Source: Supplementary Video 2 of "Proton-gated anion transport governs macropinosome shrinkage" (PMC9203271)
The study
The authors use mouse bone-marrow-derived macrophages to ask which ion transporters act in macropinosomes, the large fluid-filled vacuoles that form when the cells are stimulated with the growth factor M-CSF. They follow the vacuoles live after loading them with fluorescent dextran from the medium.

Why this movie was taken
To follow one candidate, the acid-activated chloride channel TMEM206 (also called ASOR), in living cells. Wild-type macrophages were transfected with TMEM206 carrying a GFP tag at its C-terminus (green). M-CSF was added together with 70 kDa TMR-dextran (red), which marks fluid taken up from the medium; dye and M-CSF were washed off after about 3.5 min. Single panel, merged colours, spinning disc microscopy at 37 °C. The methods describe z-stacks with 0.6 µm steps; whether the movie shows a projection is not stated. Two frames per minute; the printed clock runs from 05:00 to 15:00 (minutes:seconds, taken to be time after M-CSF addition). Scale bar 5 µm.

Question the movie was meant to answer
Where is TMEM206-GFP relative to the dextran-labelled macropinosomes, and how do the two signals behave over time?

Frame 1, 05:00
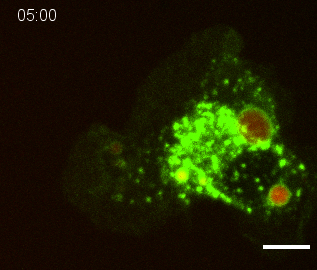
Macrophages stimulated with M-CSF ruffle and seal gulps of medium into macropinosomes, which must then return membrane to the surface and shed most of their fluid. Work on macrophages shows that Na⁺ and Cl⁻ leave the vacuole and water follows, so it shrinks (PMC9630563). TMEM206 is a candidate for the Cl⁻ exit because luminal acid opens it. The trapped 70 kDa dextran is too large to cross the membrane, so it should concentrate as water leaves. Both ends of TMEM206 face the cytosol (PMC6663466), so acid in the lumen should not quench the GFP tag. The tag reports where the channel is, not whether it conducts.

At 05:00, after dye washout, uptake has already produced sealed vacuoles: one with a slightly oval lumen about 3.4 µm across and dim dextran, one about 1.8 µm with dextran about twice as bright, so probably already more concentrated, and smaller dextran-positive bodies. TMEM206-GFP already borders the two large ones as a thin rim, thickened into patches where vesicles crowd the biggest. Most of the channel sits in a dense vesicle cluster beside a dark area that is probably the nucleus. In these macrophages TMEM206 is mainly reported on early endosomes (PMC9630563), so the vesicles are probably largely endosomes, with some overexpressed protein perhaps elsewhere. The cell edge carries little signal, so delivery from internal vesicles is plausible, but one frame cannot show it.

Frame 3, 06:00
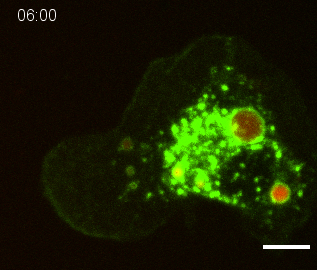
Both macropinosomes are maturing and have started to lose fluid. The smaller one changes more: its dextran-filled lumen narrows from about 1.8 to 1.7 µm, roughly a fifth of its volume, while its dextran brightens by about a quarter. The largest rounds up from its oval shape as its lumen narrows from about 3.4 to 3.2 µm, perhaps 15% of its volume, with dextran only slightly brighter, and it draws about 0.8 µm closer to the vesicle cluster. Its TMEM206-GFP rim becomes more continuous and somewhat brighter on the side away from the cluster, a little more than the small loss of surface would produce by crowding. Fusion of channel-bearing vesicles, or spread of channel within the membrane, could explain this, though no single fusion is resolved.

In the thin lamella, a small dextran-positive body moves about 1 µm inward, probably on dynein, and gains a faint TMEM206-GFP ring, as do nearby vesicles. The lamella meanwhile advances over 2 µm, nearly all in the first 30 s, probably by actin assembly that persists after M-CSF washout. A faint signal now traces its margin, so some channel may be at the surface, though folded membrane or focus could also produce that line.

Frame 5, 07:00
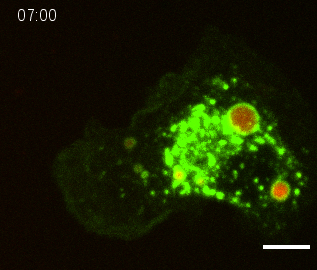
The largest macropinosome now shrinks at its fastest. Its dextran-filled lumen narrows from about 3.2 to 2.8 µm in one minute, more than a third of its volume if it is a sphere, and the dextran brightens by nearly half, as expected if water leaves and the polymer stays. A focal shift would not concentrate the dye in step with the volume. TMEM206-GFP now rings the vacuole almost evenly and more strongly. The surface contracts by about a quarter in this minute, so crowding of channel already in the membrane could account for the whole rise, although vesicles remain packed on one side. The timing fits Cl⁻ exit through TMEM206 without showing it. The smaller vacuole loses about another 15% of its volume, to a lumen of about 1.6 µm, as its dextran brightens further.

The lamella reverses its earlier advance: its outer edge withdraws about 1 µm and its margins fold. Within it, a TMEM206-positive vesicle travels about 1.8 µm inward and comes to lie beside a faint dextran-positive body, without visible fusion. The brightest small dextran body in the lamella holds its place while its channel ring strengthens.

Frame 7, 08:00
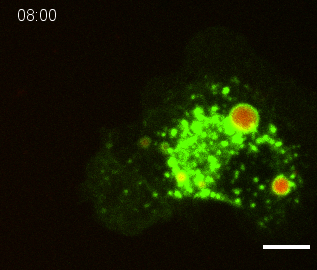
The largest macropinosome keeps shrinking fast. Its lumen narrows from about 2.8 to 2.5 µm, about a quarter of its volume if it is a sphere, and the dextran brightens further in near proportion, as expected when water leaves and the polymer stays. TMEM206-GFP still encircles it, with vesicles pressed against one side. The channel is thus in place during fluid loss, though its activity remains unshown. The smaller vacuole, which shrank over the first two minutes, now holds its size near 1.6 µm while a TMEM206-positive vesicle touches its outer side.

In the lamella, the channel-bearing vesicle and the dextran body it had approached first appear as one ringed body, suggesting fusion, although overlap could look the same. What is probably this body then travels about 3 µm to the vesicle cluster within 30 s, a speed compatible with dynein transport. The brighter dextran body further out also moves inward, by about 1.6 µm. It has become smaller and brighter since 07:00 and already carries a TMEM206-GFP ring before reaching the cluster, so it may be a small macropinosome concentrating its contents too. The lamella's outer edge withdraws about 3 µm and its bright margin fades, so that line was probably folded membrane rather than concentrated channel.

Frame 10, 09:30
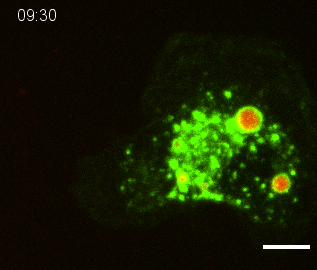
The largest macropinosome continues to lose fluid, step by step in every frame. Its lumen narrows from about 2.5 to 2.3 µm, about a quarter of its volume over 90 s, so slower than before. The dextran brightens again, to more than twice its level at 06:00, so water rather than polymer is leaving. TMEM206-GFP still encircles it, with the same vesicle patch against one side. The smaller vacuole holds its size near 1.6 µm despite its own rim, so channel presence alone does not set the shrinkage rate. The vesicle touching it no longer does; it may have detached or fused.

The outer dextran body from the lamella, already ringed by TMEM206-GFP, travels about 3.4 µm to the vesicle cluster. At 09:00 it lies within 1 µm of the other dextran body, which had reached the cluster edge earlier. At 09:30 only one remains there, holding about as much dextran as the two together, which is consistent with fusion between them, although tight overlap would look the same. It keeps a channel ring, now within the bright cluster.

A broad, thin lamella spreads beside the largest macropinosome, and the older one re-extends about 1 µm, so actin-driven protrusion continues well after washout.

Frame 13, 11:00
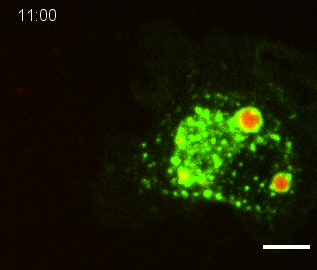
The largest macropinosome's shrinkage slows but has not stopped. Its lumen narrows from about 2.28 to 2.16 µm in 90 s, about 15% of its volume, a third of the fractional rate seen around 06:00 to 07:00. The remaining osmolytes, including concentrated dextran, may increasingly hold water, or ion exit may have slowed. TMEM206-GFP still encircles it, so losing the channel altogether does not explain the slowdown. A bright channel patch appears on the outer side at the end and overlaps the dextran; vesicle fusion, or a vesicle lying over it, could cause this.

The smaller vacuole nearly holds its size while TMEM206-positive vesicles settle against opposite sides. The outer one, separate at first, makes contact by 10:30 and stays 30 s without visible fusion.

The older lamella withdraws about 2 µm and its vesicles move inward about as far, perhaps carried by the retraction or by dynein. The broad lamella extends a new lobe and folds into a curved ruffle. Since the dye is gone, any new vacuole there would be dextran-free.

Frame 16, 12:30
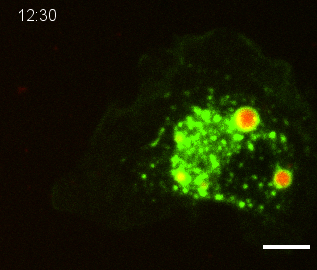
The largest macropinosome has reached a near-plateau: its lumen stays at about 2.1 µm, and it keeps its dextran and its TMEM206-GFP rim. The channel's presence therefore does not ensure continued shrinkage; ion exit may have slowed, or trapped solutes may be holding the remaining water. The dextran now saturates the display over much of the lumen, so size rather than brightness has to report further water loss. A channel-rich spot overlies the outer part of the lumen at 11:30. It no longer does so at 12:00, but the rim on that side stays thickened through 12:30, so the spot may have shifted along the membrane, or a vesicle may still be lying against it.

The smaller vacuole narrows only slightly, to a lumen of about 1.5 µm. Its outer bump disappears by 12:30 and a small point projects from another side, perhaps a shifted vesicle or a budding tubule.

The older lamella re-extends steadily by about 4 µm, probably through actin assembly, while the broad lamella's curved ruffle flattens without leaving a visible vacuole. Beside the vesicle cluster, a curved TMEM206-positive structure about 2 µm long appears where separate vesicles lay. It could be an endosomal tubule, aligned vesicles, or one vesicle smeared by movement during acquisition.

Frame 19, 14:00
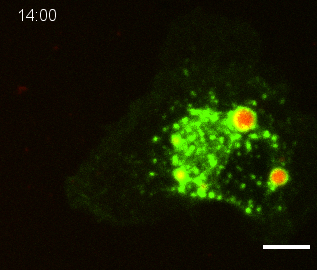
Both large macropinosomes are now in a stable, concentrated state. The largest keeps a lumen of about 2.1 µm and the other about 1.5 µm. Both keep bright dextran and TMEM206-GFP rims, so water loss and uptake are probably close to balance, with the channel still in place. A channel-rich patch overlaps the largest vacuole's lower side from 13:00, beside the one on its outer side, and is still there, fainter, at 14:00. Vesicles also gather against the smaller one's inner side, suggesting continued docking, but neither site shows a resolved fusion. A faint dextran body that has stayed near the smaller vacuole's outer side carries no clear TMEM206 ring and moves along it toward the largest one, so not every dextran-bearing compartment carries visible channel.

The curved structure beside the vesicle cluster shortens into one or two spots by 13:00. It could have been a tubule that broke up or retracted, but aligned vesicles moving apart fit as well.

The broad lamella pushes a thin lobe outward by about 2 µm, mostly after 13:00, probably through actin assembly, while the older lamella withdraws about 1.4 µm. The lobe's edge lacks a bright line, again pointing to folded membrane rather than channel enrichment at earlier bright margins.

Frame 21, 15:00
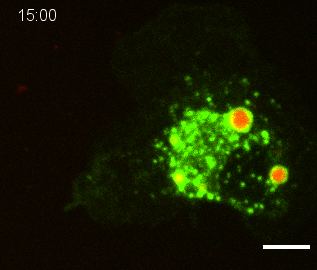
Both macropinosomes hold their plateau to the end, with lumens of about 2.1 and 1.5 µm, bright dextran and TMEM206-GFP rims. If spherical, the largest has lost about 70% of its volume since 06:00 and three quarters since 05:00, mostly before 09:30, and it carried the channel throughout. It has stayed round while its surface fell to about 40%, so much membrane must also have left, probably in tubules or vesicles too small to resolve here. The smaller vacuole has lost over 40% since 05:00, mostly by 07:00, and its brighter dextran at 05:00 suggests it had begun earlier. This places TMEM206 where it could release Cl⁻, but without a channel-deficient cell it does not show that shrinkage needs it.

The patch over the largest vacuole evens out by 15:00, and the vesicles on the smaller one's inner side loosen, so these contacts are probably transient or end in unresolved fusion.

The broad lamella spreads sideways by about 5 µm at a fairly steady rate, probably by actin assembly. The older lamella's upper flank and tip withdraw, leaving a 2 µm spike, probably a retraction fibre still attached to the substrate.

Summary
M-CSF makes macrophages seal medium into macropinosomes, which must then release ions and water. Trapped dextran stays behind and becomes concentrated. TMEM206 could let Cl⁻ out once the lumen acidifies.

At 05:00 two large vacuoles already carry TMEM206-GFP, beside a dense cluster of vesicles that are probably largely endosomes. The largest moves toward this cluster, and its channel rim becomes more continuous by 06:00. Its lumen shrinks from about 3.4 µm at 05:00 to 2.3 µm at 09:30, fastest between 06:00 and 07:00, and plateaus near 2.1 µm by about 12:00. If spherical, it loses about three quarters of its volume. Its dextran brightens nearly threefold by 11:00, close to what retained polymer predicts. The smaller vacuole starts with brighter dextran and loses over 40%, mostly by 07:00, ending near 1.5 µm.

Small dextran bodies gain channel rings in the lamella, move to the cluster between about 07:30 and 09:30, and two of them probably merge there. The lamellae keep spreading and withdrawing, probably through actin assembly and retraction. Both large vacuoles keep channel and dextran to 15:00.

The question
The movie answers the location question clearly for these two macropinosomes. TMEM206-GFP surrounds the dextran-filled lumen from 05:00 and persists to 15:00, while the strongest channel signal lies in neighbouring vesicles. Frames 07:00, 09:30 and 15:00 show the rim best.

The behaviour over time is answered partly. As the largest vacuole shrinks, its dextran brightens and its rim stays. The rim strengthens until 07:00, but the membrane area falls by about a third meanwhile, so crowding explains most of the rise. Recording starts after the channel has arrived and no fusion is resolved, so delivery remains inferred; other work favours supply from early endosomes (PMC9630563). One cell with overexpressed channel cannot show endogenous location, Cl⁻ conductance or a need for TMEM206. That need rests on knockout cells: in the companion movies the largest wild-type vacuole falls to about a fifth of its volume by 15:00, while the largest one without TMEM206 keeps more than half.

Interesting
1. The two macropinosomes follow the same course at different times: the smaller finishes most of its visible shrinkage by 07:00, the larger by about 11:00. They may differ in age or size and approach a common osmotic limit. I am confident of the timing difference, less of the cause. Late dextran saturates the display, so equal final concentration is not shown. Timing each vacuole from closure, with calibrated dextran and luminal pH and Cl⁻ sensors, would test this.

2. After 07:00 the largest vacuole's rim barely brightens although its surface falls by about 40% by 11:00. Channel may leave with the membrane that a shrinking, still round vacuole has to shed, while the vesicle patch on its cluster side may exchange membrane with it. I have low confidence, because bleaching and display saturation could also flatten the signal and no tubule is resolved. Fast volumetric imaging with Rab5, SNX5 and a second membrane marker, plus photobleaching of the rim, would separate delivery, removal and crowding.

3. Small dextran bodies acquire visible TMEM206 rings while still in the lamella, before reaching the cluster, and the brightest becomes smaller and its dextran brighter over the same minutes. They may be small macropinosomes repeating the large vacuole's course. I have moderate confidence in the rings, less in whether channel is added or concentrated by contraction. Tracking closure with a plasma-membrane marker alongside TMEM206-GFP would tell.

